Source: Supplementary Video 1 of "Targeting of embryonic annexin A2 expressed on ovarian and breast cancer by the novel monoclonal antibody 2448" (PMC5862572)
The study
The authors characterise a mouse IgG1, 2448, raised against whole human embryonic stem cells, and test whether it could be used against ovarian and breast cancer, including as a carrier for toxic drugs.

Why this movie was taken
It accompanies a flow cytometry assay of antibody uptake in IGROV1 human ovarian cancer cells. The movie legend says only "cancer cells"; IGROV1 is likely but not stated. Live cells were pre-incubated at 4° C with 2448 coupled to a pH-sensitive dye (CypHER5E in the methods), then moved to 37° C and filmed by time-lapse fluorescence microscopy. The dye fluoresces most in acidic surroundings, such as endosomes and lysosomes. Single panel: a grey transmitted-light image with a yellow overlay, presumably the dye (the colour is not explained). No control cells are shown. Scale bar 15 µm. 121 frames; the legend mentions a 24 h period, but the frame interval is not given. The printed clock reads about 1.4 s on the first frame and 0 on the last, so it should not be trusted.

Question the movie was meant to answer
Does dye signal from the labelled antibody change in the cells over time at 37° C, and if so, when and where?

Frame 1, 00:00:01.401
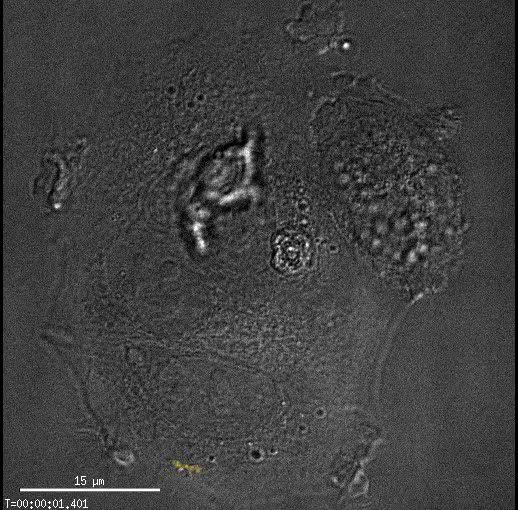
These living cancer cells, probably IGROV1 ovarian cells, carry an antibody bound to antigen on their surface, and the experiment asks whether they swallow it. At 4° C membrane traffic nearly stops, so antibody can bind but is hardly taken up. At 37° C endocytosis resumes: plasma membrane pinches inward with its cargo, and proton pumps (V-ATPases) acidify the resulting endosomes and lysosomes. CypHER5E is dim at the neutral cell surface and brightens once protonated, so it reports arrival in acid compartments rather than binding. That route matters for drug delivery, since many antibody–drug conjugates release their toxin there.

The cells are attached and spread so thinly that their borders are hard to trace. One neighbour is packed with vesicles or granules, and a concave edge beneath it suggests a contractile margin held between adhesions. A compact granular body near the centre could be a vacuole cluster or an apoptotic fragment.

Almost all the cells lack dye signal, as expected if most antibody is still outside acid compartments, although unlabelled cells would look the same. The exception is one small, irregular patch near the cluster's lower margin: perhaps early uptake, an antibody aggregate or dying material. The granule-rich cell shows no signal, so its vesicles hold no detectable acidified antibody yet.

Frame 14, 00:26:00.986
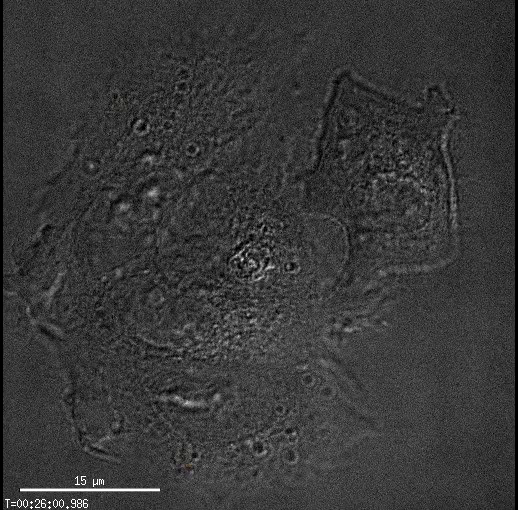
The granule-rich cell stops blebbing and spreads, while its neighbours still show almost no acidified antibody. Its bumps first grow more prominent, with rounded protrusions bulging at its margin, then disappear between about 18 and 22 minutes on the printed clock. By 26 minutes it is flat and angular, with smooth edges and granules clustered around a probable nucleus. I earlier read the bumps as vesicles, but many were probably surface blebs, where cortical contraction pushes out weakly anchored membrane. Regained cortical anchoring and actin-driven spreading could flatten them, perhaps as the cell recovers from chilling or handling, although a focus shift could contribute.

The central granular body loosens into an irregular cluster, which fits regrouping organelles but doesn't identify it.

CypHER5E signal in the original patch fades almost completely, so it hasn't accumulated there; bleaching, dispersal or defocus could explain this. A barely detectable speck in the upper cell is too faint to call uptake.

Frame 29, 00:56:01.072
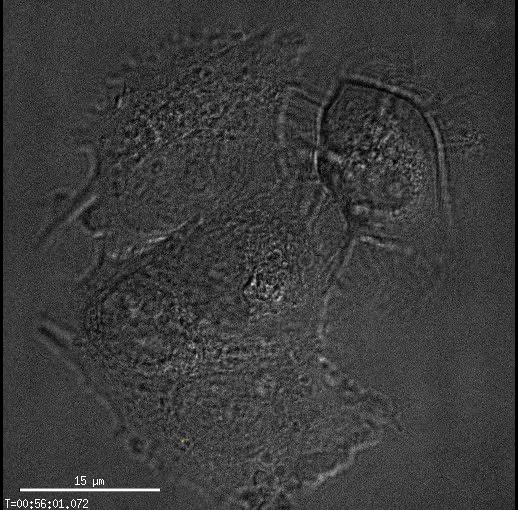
The granule-rich cell now pulls in, so its earlier flattening was only temporary. It keeps its angular outline until about 36 minutes, then rounds up progressively, leaving thin retraction fibres beyond its margin and strands toward its neighbour. Actomyosin tension is probably drawing the body inward while adhesions hold the fibres' tips. Migration, stress or early mitotic rounding could each explain this; no condensed chromosomes are visible.

The upper and middle cells also become distinct: from about 40 minutes a border ridge sharpens, and by 52 a notch opens at its outer end as the upper cell's edge retracts. Contact is loosening there, though not lost along the whole border.

The central granular cluster persists beside the middle cell's probable nucleus, making an apoptotic fragment less likely and clustered organelles likelier. It shows no CypHER5E signal. Only a tiny, flickering speck remains in the lower cell, so after nearly an hour on the printed clock, acidified antibody has not detectably accumulated.

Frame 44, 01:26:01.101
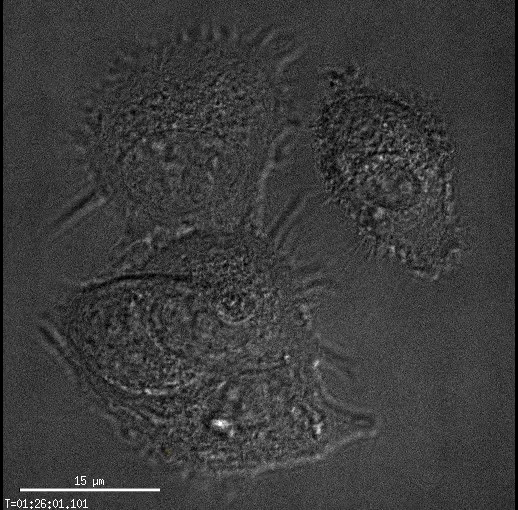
The granule-rich cell pulls away from the cluster, reducing the contact that had begun to loosen to a few fine fibres. It stays rounded with a smooth rim until about 1:12 on the printed clock. By 1:16 it has spread again, with a rough, ruffled margin; a gap then opens, and by 1:26 its body lies clear of its neighbours. Their edges pull back, leaving fibres that span the gap and reach close to its margin, so the break may not be complete. Actomyosin tension probably outweighed cell–cell adhesion, while new actin-driven protrusion re-spread the cell. Its respreading, with a nucleus-like outline visible, argues against the mitotic rounding I suggested.

The middle and lower cells draw in too, and the border between them sharpens. The lower cell narrows to a pointed corner, probably held by a remaining adhesion. The middle cell's organelle cluster moves inward beside a second oval outline, either another nucleus or an overlapping cell.

CypHER5E remains confined to a faint, flickering speck in the lower cell, so vigorous membrane movement hasn't brought detectable antibody accumulation in acid compartments. The brief refractile flashes carry no dye signal.

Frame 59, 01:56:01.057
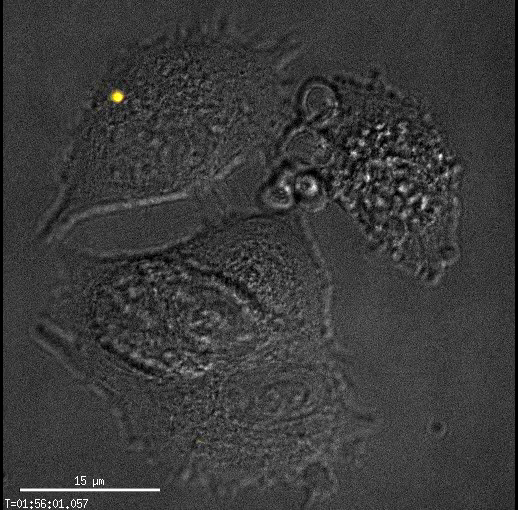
The upper cell now carries the first strong CypHER5E signal, a single compact body about 1.3 µm across. It is absent up to 1:44 on the printed clock, blurred near the cell's outer margin at 1:46, sharp by 1:48 and nearly 3 µm from its first position by 1:52. It could be an endosome or lysosome holding concentrated antibody, but its abrupt, isolated arrival within one frame also fits labelled aggregate or debris settling onto the cell. Blur giving way to sharpness suggests a change of focus, so the brightening alone cannot show acidification. No other cell gains comparable signal.

The upper and middle cells separate along much of their border from about 1:38, leaving a gap with smooth, concave edges, as expected of contractile margins strung between adhesions.

The granule-rich cell turns coarsely bumpy from about 1:36 and by 1:56 pushes large blebs toward its neighbours, suggesting weakened cortical anchoring; stress or early death is possible. It isn't isolated: one fibre from the middle cell's side thickens by 1:32 into a clear strand that still touches it at 1:52.

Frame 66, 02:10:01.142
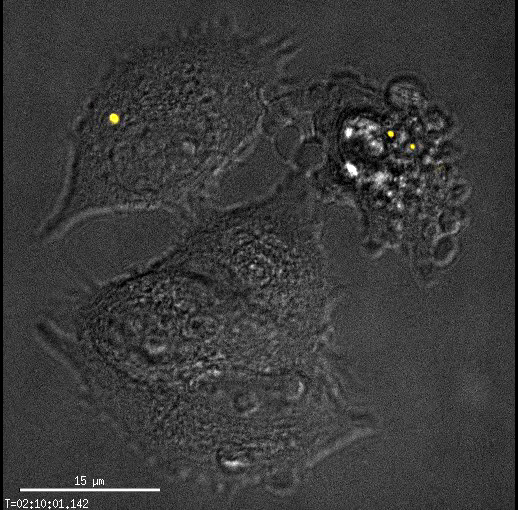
The granule-rich cell now carries acidified antibody. A faint CypHER5E patch shows near its outer side from 2:04 to 2:08 on the printed clock and fades; two sharp spots appear among its granules at 2:08 and persist at 2:10, 2.3 then 2.8 µm apart. Their place among the organelles, away from the large blebs, fits late endosomes or lysosomes that have collected internalised antibody. A focus shift could make them seem to appear suddenly.

This cell blebs violently, with large protrusions swelling and vanishing within a few minutes around its rim, so actomyosin is probably still contracting. Stress or early apoptosis remains possible, and altered acidity in a dying cell could also affect the dye. Yet it stays in touch with the middle cell's side, and thin membrane extensions now reach the upper cell again, so its detachment was not final.

The upper cell's labelled body persists and drifts about 2 µm, staying with the cell. That favours a cell-associated endosome, lysosome or aggregate over floating debris. The middle and lower cells show no clear signal.

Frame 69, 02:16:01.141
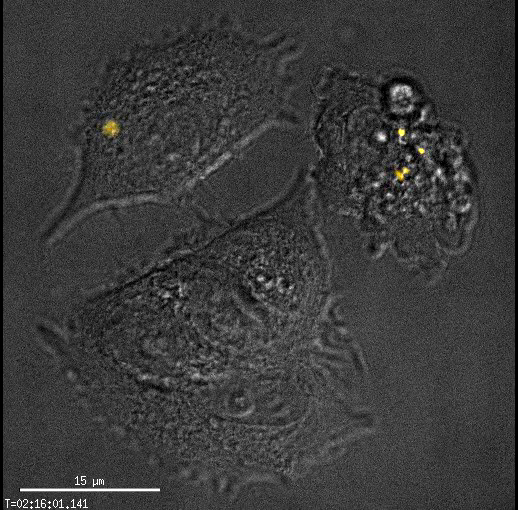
The granule-rich cell gains a third site of acidified antibody: an irregular CypHER5E cluster about 4 µm from the earlier spots. A trace there at 2:14 on the printed clock becomes strong by 2:16, while the first two spots persist nearly 3 µm apart. Persistent signal among the granules strengthens the case for late endosomes or lysosomes, and the cluster's lumpy shape suggests several grouped or fusing. The upper cell's labelled body blurs and dims at 2:16, however, so its own vertical movement or a focus change is likely, and the new cluster may have come into focus rather than newly acidified.

The same cell flattens into a thin sheet on the side facing its neighbours and loses the broad clear blebs it carried there at 2:14, but a prominent refractile bleb remains and small blebs still line its outer rim. The cortex has probably re-anchored only locally, so stress or early death is not excluded. The cell has separated from the upper cell but still meets the middle cell's tip, while the upper–middle contact narrows to thin strands. The middle and lower cells still lack detectable signal.

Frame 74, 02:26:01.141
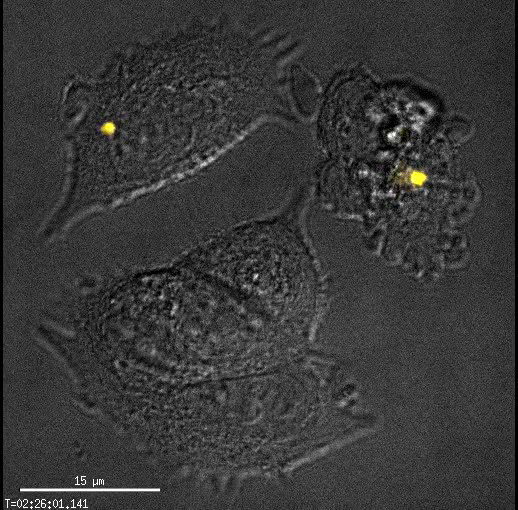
The granule-rich cell appears to gather its acidified antibody into fewer, larger compartments. Its newest CypHER5E cluster first brightens at 2:18 on the printed clock, then breaks into dimmer points and haze by 2:22 as the earlier two spots fade. By 2:24 one bright body stands beside a hazy patch, and by 2:26 it is nearly 2 µm across. Late endosomes or lysosomes probably clustered or fused, perhaps with further antibody delivery. Vertical movement is an alternative: the upper cell's body also sharpens, dims at 2:24 and brightens again, so brightness alone cannot show new acidification.

This cell's cortex is not stabilising. It throws out long looping membrane extensions from 2:18 to 2:24, then becomes knobbly with a large bulge, so stress or early apoptosis remains plausible.

The upper and middle cells lose their last visible strands by 2:20, and the upper cell's facing edge straightens, consistent with contractile tension. The middle cell draws in, sharpening its border with the lower cell; neither shows detectable dye signal.

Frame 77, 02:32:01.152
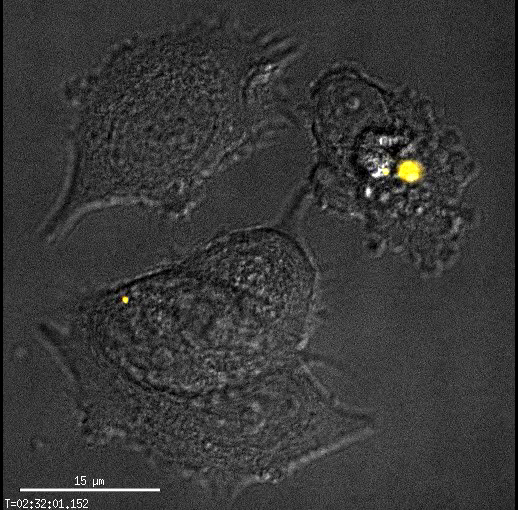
The middle cell now gains its first clear CypHER5E signal, a speck well under 1 µm across just inside its outer margin. It is absent at 2:28 on the printed clock, appears at 2:30 and persists at 2:32 after shifting about 1 µm, which suits a small peripheral endosome, though a single surface aggregate is possible.

The granule-rich cell's main labelled compartment widens from just under 2 to nearly 3 µm, and the hazy patch beside it resolves into a separate spot 2.5–3 µm away. Fusion or further antibody delivery could enlarge an endolysosome, but its softer edge means defocus may exaggerate the growth. The upper cell's body blurs at 2:30 and is gone by 2:32, probably by leaving focus.

The granule-rich cell still throws out short-lived blebs, including a large loop against the upper cell at 2:30. At 2:32 it shows a smooth oval with a nucleolus-like spot; if this is its nucleus, it isn't visibly fragmented, as it would be in late apoptosis. The upper cell's straight, taut edge becomes ragged, suggesting local loss of tension or new ruffling.

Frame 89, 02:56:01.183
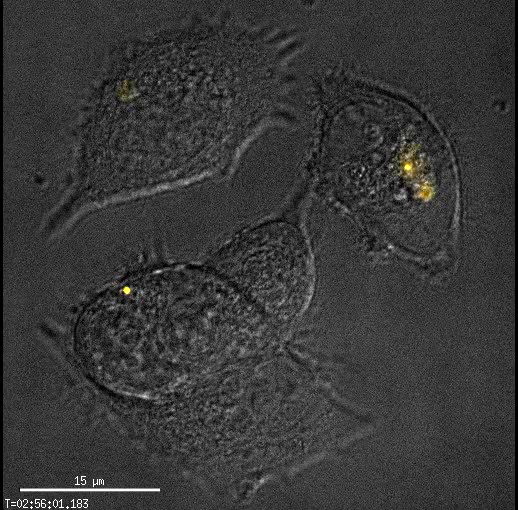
The granule-rich cell stops blebbing and re-spreads, and its acidified antibody resolves into many small compartments. Blebs still cover it at 2:36 on the printed clock but dwindle from 2:40; by 2:48 it has a broad, curved sheet, and by 2:56 a smooth fan-like rim. Actin polymerisation probably now drives its edge, with the cortex re-anchored. With its nucleus-like outline still intact, this recovery argues against committed apoptosis.

Its single CypHER5E body swells and softens to almost 4 µm at 2:40, then resolves into spots and clusters strung over about 6 µm. The enlargement I attributed to fusion was therefore more likely a crowded, defocused group of endolysosomes that spread out as the cell flattened.

The middle cell's speck vanishes from 2:36 to 2:52 and returns nearby at 2:56, while faint signal reappears in the upper cell at 2:52; focus could explain both. A sharpening border between the middle cell and its second oval now favours an overlapping cell, still tethered to the granule-rich one.

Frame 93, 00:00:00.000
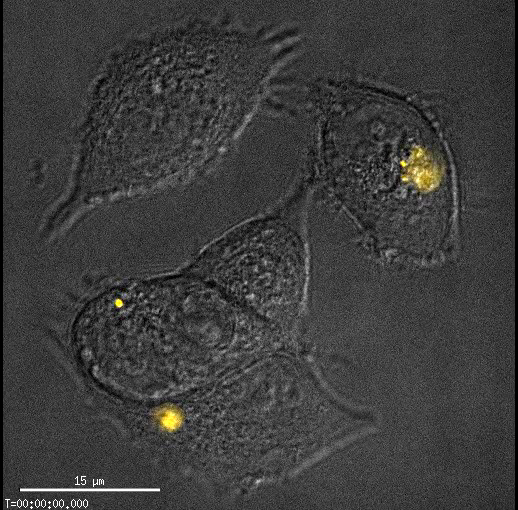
The lower cell now gains its first substantial CypHER5E signal. The body is absent at 2:58 on the printed clock, faint at 3:00 and brighter in each of the next two frames, where the clock wrongly reads zero. It is about 3 µm across and lies beside the middle cell's margin. Stepwise brightening fits antibody collecting in clustered, acidifying endolysosomes, but its soft edge means a group moving toward focus would look similar, and the overlap leaves its owner uncertain.

The granule-rich cell's spots merge into a hazy mass 4–5 µm wide, with small sharp points on its inner side. Endolysosomes are probably regrouping while the cell stays spread; defocus may blur them together. The middle cell's speck persists throughout, favouring a stable compartment over a transient, whereas the upper cell's faint signal is gone by 2:58.

The middle cell reveals a round nuclear outline. A bleb-like bulge at its junction with the lower cell swells by 3:00, then collapses, probably through brief cortical weakening and re-anchoring. The upper cell's notched edge smooths into one curve, suggesting tension is redistributed.

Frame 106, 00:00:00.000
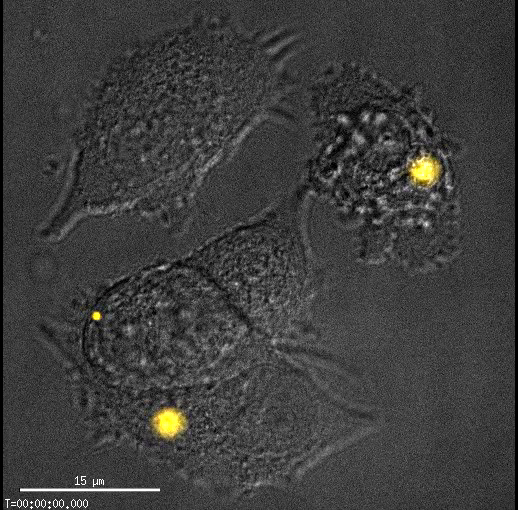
The cells now hold acidified antibody in a few lasting stores. The granule-rich cell's hazy CypHER5E mass contracts early into a round body just over 3.5 µm across, probably endolysosomes clustering on one side of the nucleus. The lower cell's store nearly doubles in total signal at first, then levels off in the same place at similar size, which makes a passing focus effect less likely and suggests little further loading. Soft, disc-like edges still can't separate one large compartment from a blurred cluster.

The middle cell's speck creeps nearly 3 µm outward until it meets the margin, which draws in toward it. That slow drift fits an endosome carried by cortical flow, or a surface aggregate, better than fast motor transport.

The upper cell shows a faint, blurred ring of dye for two consecutive frames midway, which then disappears. A dim store passing near the focal plane is likely; brief acidification is less so.

The granule-rich cell's smooth rim turns ragged, then the cell suddenly becomes coarsely bumpy, so blebbing or stress has probably returned and its recovery was temporary. Fibres spread from the middle–lower junction as membrane retracts there, while the upper cell ruffles, smooths and ruffles again.

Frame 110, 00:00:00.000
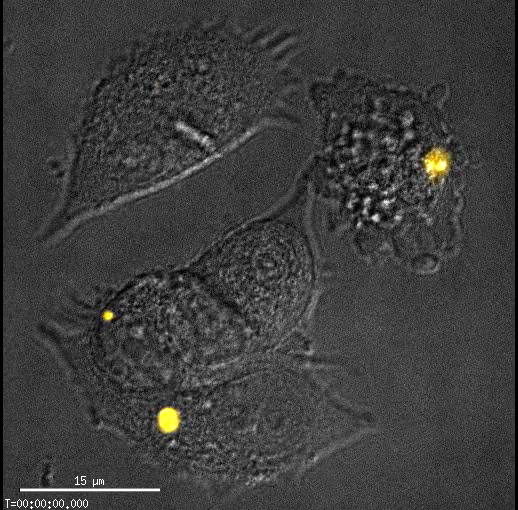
The lower and granule-rich cells now appear to store acidified antibody differently. The lower cell's CypHER5E signal shrinks and sharpens from about 3.7 to 2.9 µm while staying put, suggesting one compact endolysosome or aggregate whose earlier width was partly blur. In the granule-rich cell, the body breaks into bright points within a lumpy mass, which favours clustered endolysosomes, and shifts about 1.5 µm toward the margin.

The middle cell's speck vanishes briefly, returns, and ends just over 1 µm farther inward as the margin retracts, leaving fibres. Moving with the edge suggests cortical attachment, on either side of the membrane.

The granule-rich cell ends with round blebs at its rim, confirming renewed blebbing, yet stays tethered to its neighbour. The upper cell briefly blebs, then pulls its ragged edge into a smooth, taut arc, probably through actomyosin tension. It again shows a brief dye trace, near where the faint ring appeared before; the unlabelled rod over it resembles particles outside the cells.

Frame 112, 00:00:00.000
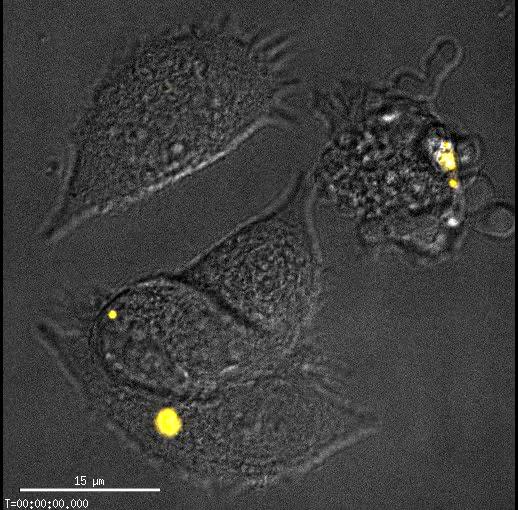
The granule-rich cell's blebbing escalates while its acidified antibody stays grouped near the outer margin. Long, looping protrusions first extend from its lower side, then retract as others swell from its top and outer side. The cortex is probably failing at changing sites while actomyosin pressure persists. Its CypHER5E mass first condenses to about 2 µm with a dim neighbour, then becomes an irregular cluster and a sharp spot about 3 µm apart, supporting several endolysosomes. The cluster now overlaps a highly refractile, dark-rimmed body, perhaps a vacuole or condensed debris; stress or early death remains plausible.

The lower cell's labelled body stays put but broadens again to 3.2–3.4 µm, so its earlier shrinkage was probably focus rather than compaction. The middle cell's speck persists as that cell rounds and its borders deepen, suggesting cortical tension. The upper cell's unlabelled rod shortens and vanishes while its edge stays taut, favouring a loose particle; it gains no clear dye signal.

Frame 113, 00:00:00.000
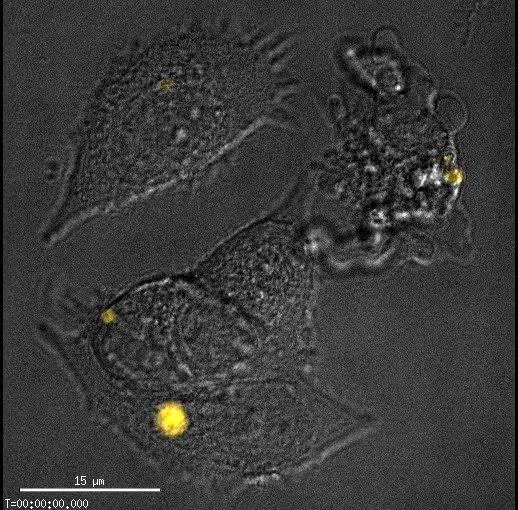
The granule-rich cell's cortex keeps giving way at new sites. The loops of the last step are replaced by smaller clear blebs on its outer and top sides, while a thick, dark-rimmed lobe now rises from its top and a long, folded protrusion runs along its lower side to its tethered neighbour. Actomyosin pressure is probably still driving the blebbing, so stress or early death remains plausible.

Its acidified antibody now shows as a dimmer, round body just under 2 µm across at the margin, with a small spot about 2 µm away. The refractile material beside it is now largely free of CypHER5E, so the overlap I noted may have been superposition.

The middle cell's speck also dims and broadens at the margin, and the lower cell's body widens to about 3.7 µm with a soft edge while its total signal hardly changes. Changed focus explains these better than lost acidity or new uptake. The upper cell's faint patch lies where a barely visible trace sat before, hinting at a small, dim store. A rounded outline clears inside the middle cell, perhaps a nucleus.

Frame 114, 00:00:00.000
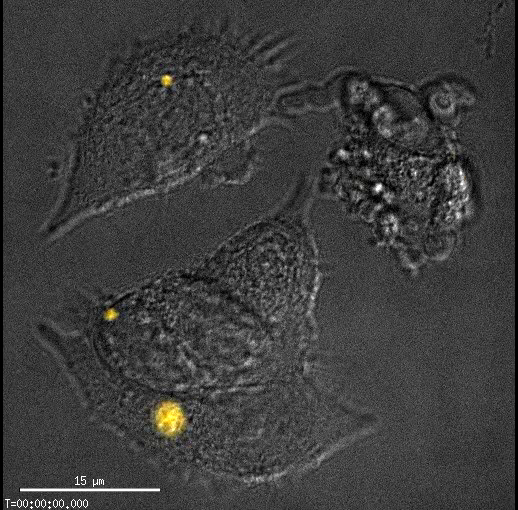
The granule-rich cell loses its detectable acidified antibody as its surface is again reshaped. Only a bare CypHER5E trace remains at the outer margin. Its compartments probably moved out of focus as the cell body shifted or rolled, though lost acidity or shedding from a stressed cell is possible. The long fold along its lower side is gone, leaving at most a faint tether to the middle cell. A looped protrusion about 7 µm long now reaches the upper cell, while rounded, ring-like bodies crowd its top, so cortical failure continues and early death remains plausible.

The upper cell's dim patch becomes a sharp, bright spot about 1.4 µm across, only about 0.6 µm away. This supports a persistent acidic store, but the middle cell's speck sharpens too, so focus may contribute more than new acidification. The lower cell's body holds its place at about 3.8 µm wide, its mottled interior hinting at clustered endolysosomes. The upper cell also pushes a small ruffled sheet from its taut edge, suggesting local actin-driven protrusion.

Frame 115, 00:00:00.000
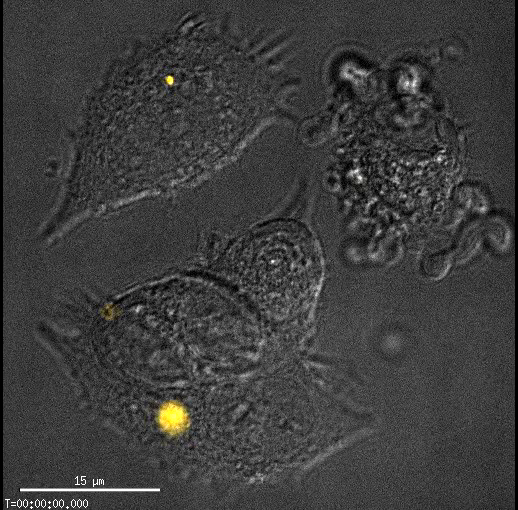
The granule-rich cell keeps blebbing, and its weakest cortex has probably moved: the loop toward the upper cell retracts to a rounded bleb, while chained, sausage-like lobes extend several micrometres from its lower outer side. Refractile lobes still crown it. Its granules stay visible yet carry no detectable CypHER5E, so lost acidity or shedding becomes somewhat likelier, though its labelled compartments may simply lie at another height.

The middle cell and the cell overlapping it draw up. The middle cell's border deepens and its neighbour becomes a dome whose concentric rings are probably optical, consistent with rising cortical tension. Retraction fibres mark the junction with the lower cell.

The middle cell's speck fades to a dim ring while the upper cell's spot stays sharp. This argues against a uniform focus shift; the rounding cell probably carried its compartment out of focus. The lower cell's store holds its place and width of about 3.8 µm, looking smoother and brighter, without clear evidence of new uptake. The upper cell withdraws its ruffled sheet.

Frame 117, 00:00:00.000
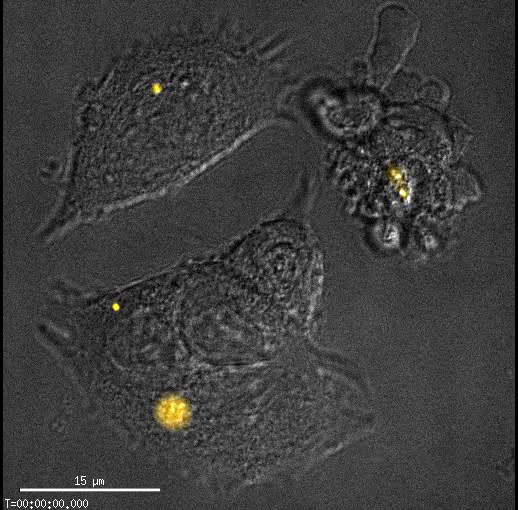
The granule-rich cell still holds acidified antibody: CypHER5E returns as a faint patch among its central granules, then brightens into two bodies just over 2 µm apart. This makes the lost acidity or shedding I raised less likely. The shifting cell body probably carried its endolysosomes out of focus and back, so their brightening need not mean new uptake.

Its chained lobes give way to broad, clear blebs, one briefly reaching the upper cell. That one withdraws as a balloon about 9 µm long rises from the top beside a thick refractile lobe. Their granule-free interiors suggest pressure is driving cytosol under detached membrane faster than organelles can follow.

The middle cell flattens again, its deep border softening and two nucleus-like outlines clearing, so cortical tension has probably eased. Its speck sharpens just inside the margin, supporting displacement from focus earlier. The upper cell's spot moves about 1.6 µm. The lower cell's mottled store stays just under 4 µm wide, while fine striations fan from its junction with the middle cell, perhaps stress fibres or membrane folds.

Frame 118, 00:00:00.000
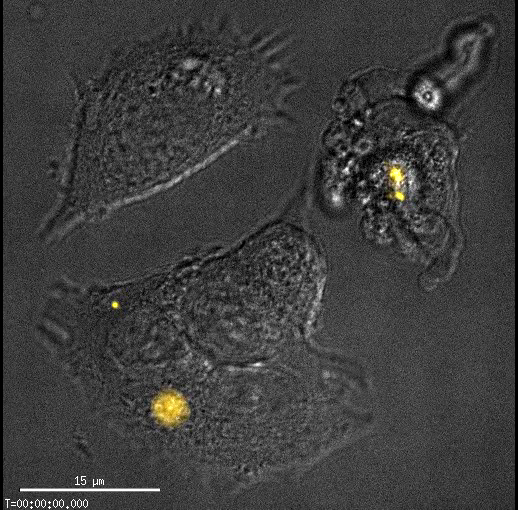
The granule-rich cell keeps its acidified antibody in place while its cortex yields elsewhere. Its two CypHER5E bodies stay 2–2.5 µm apart among the central granules, and the cell's violent reshaping barely moves them, as expected of endolysosomes held deep in the cell. The clear balloon is gone; a thick, dark-rimmed process about 10 µm long, with a refractile bead at its base, now projects from the top outer side. Granules fill a lobe facing the upper cell, so this bulge, unlike the balloon, has admitted organelles.

The upper cell loses its labelled spot and draws back its corner near the granule-rich cell, leaving fibres. A bright refractile patch appears over it in the same step, which could be organelles brought into focus by a change in height that also hid the spot, or a passing particle like those seen earlier. Loss of acidity or of a surface aggregate is also possible.

The overlapping cell's concentric rings disappear. The lower cell's striations give way to a nucleus-like outline, favouring tension folds that relaxed, although stress fibres could also disassemble. Its store, about 4 µm wide, and the middle cell's speck barely change.

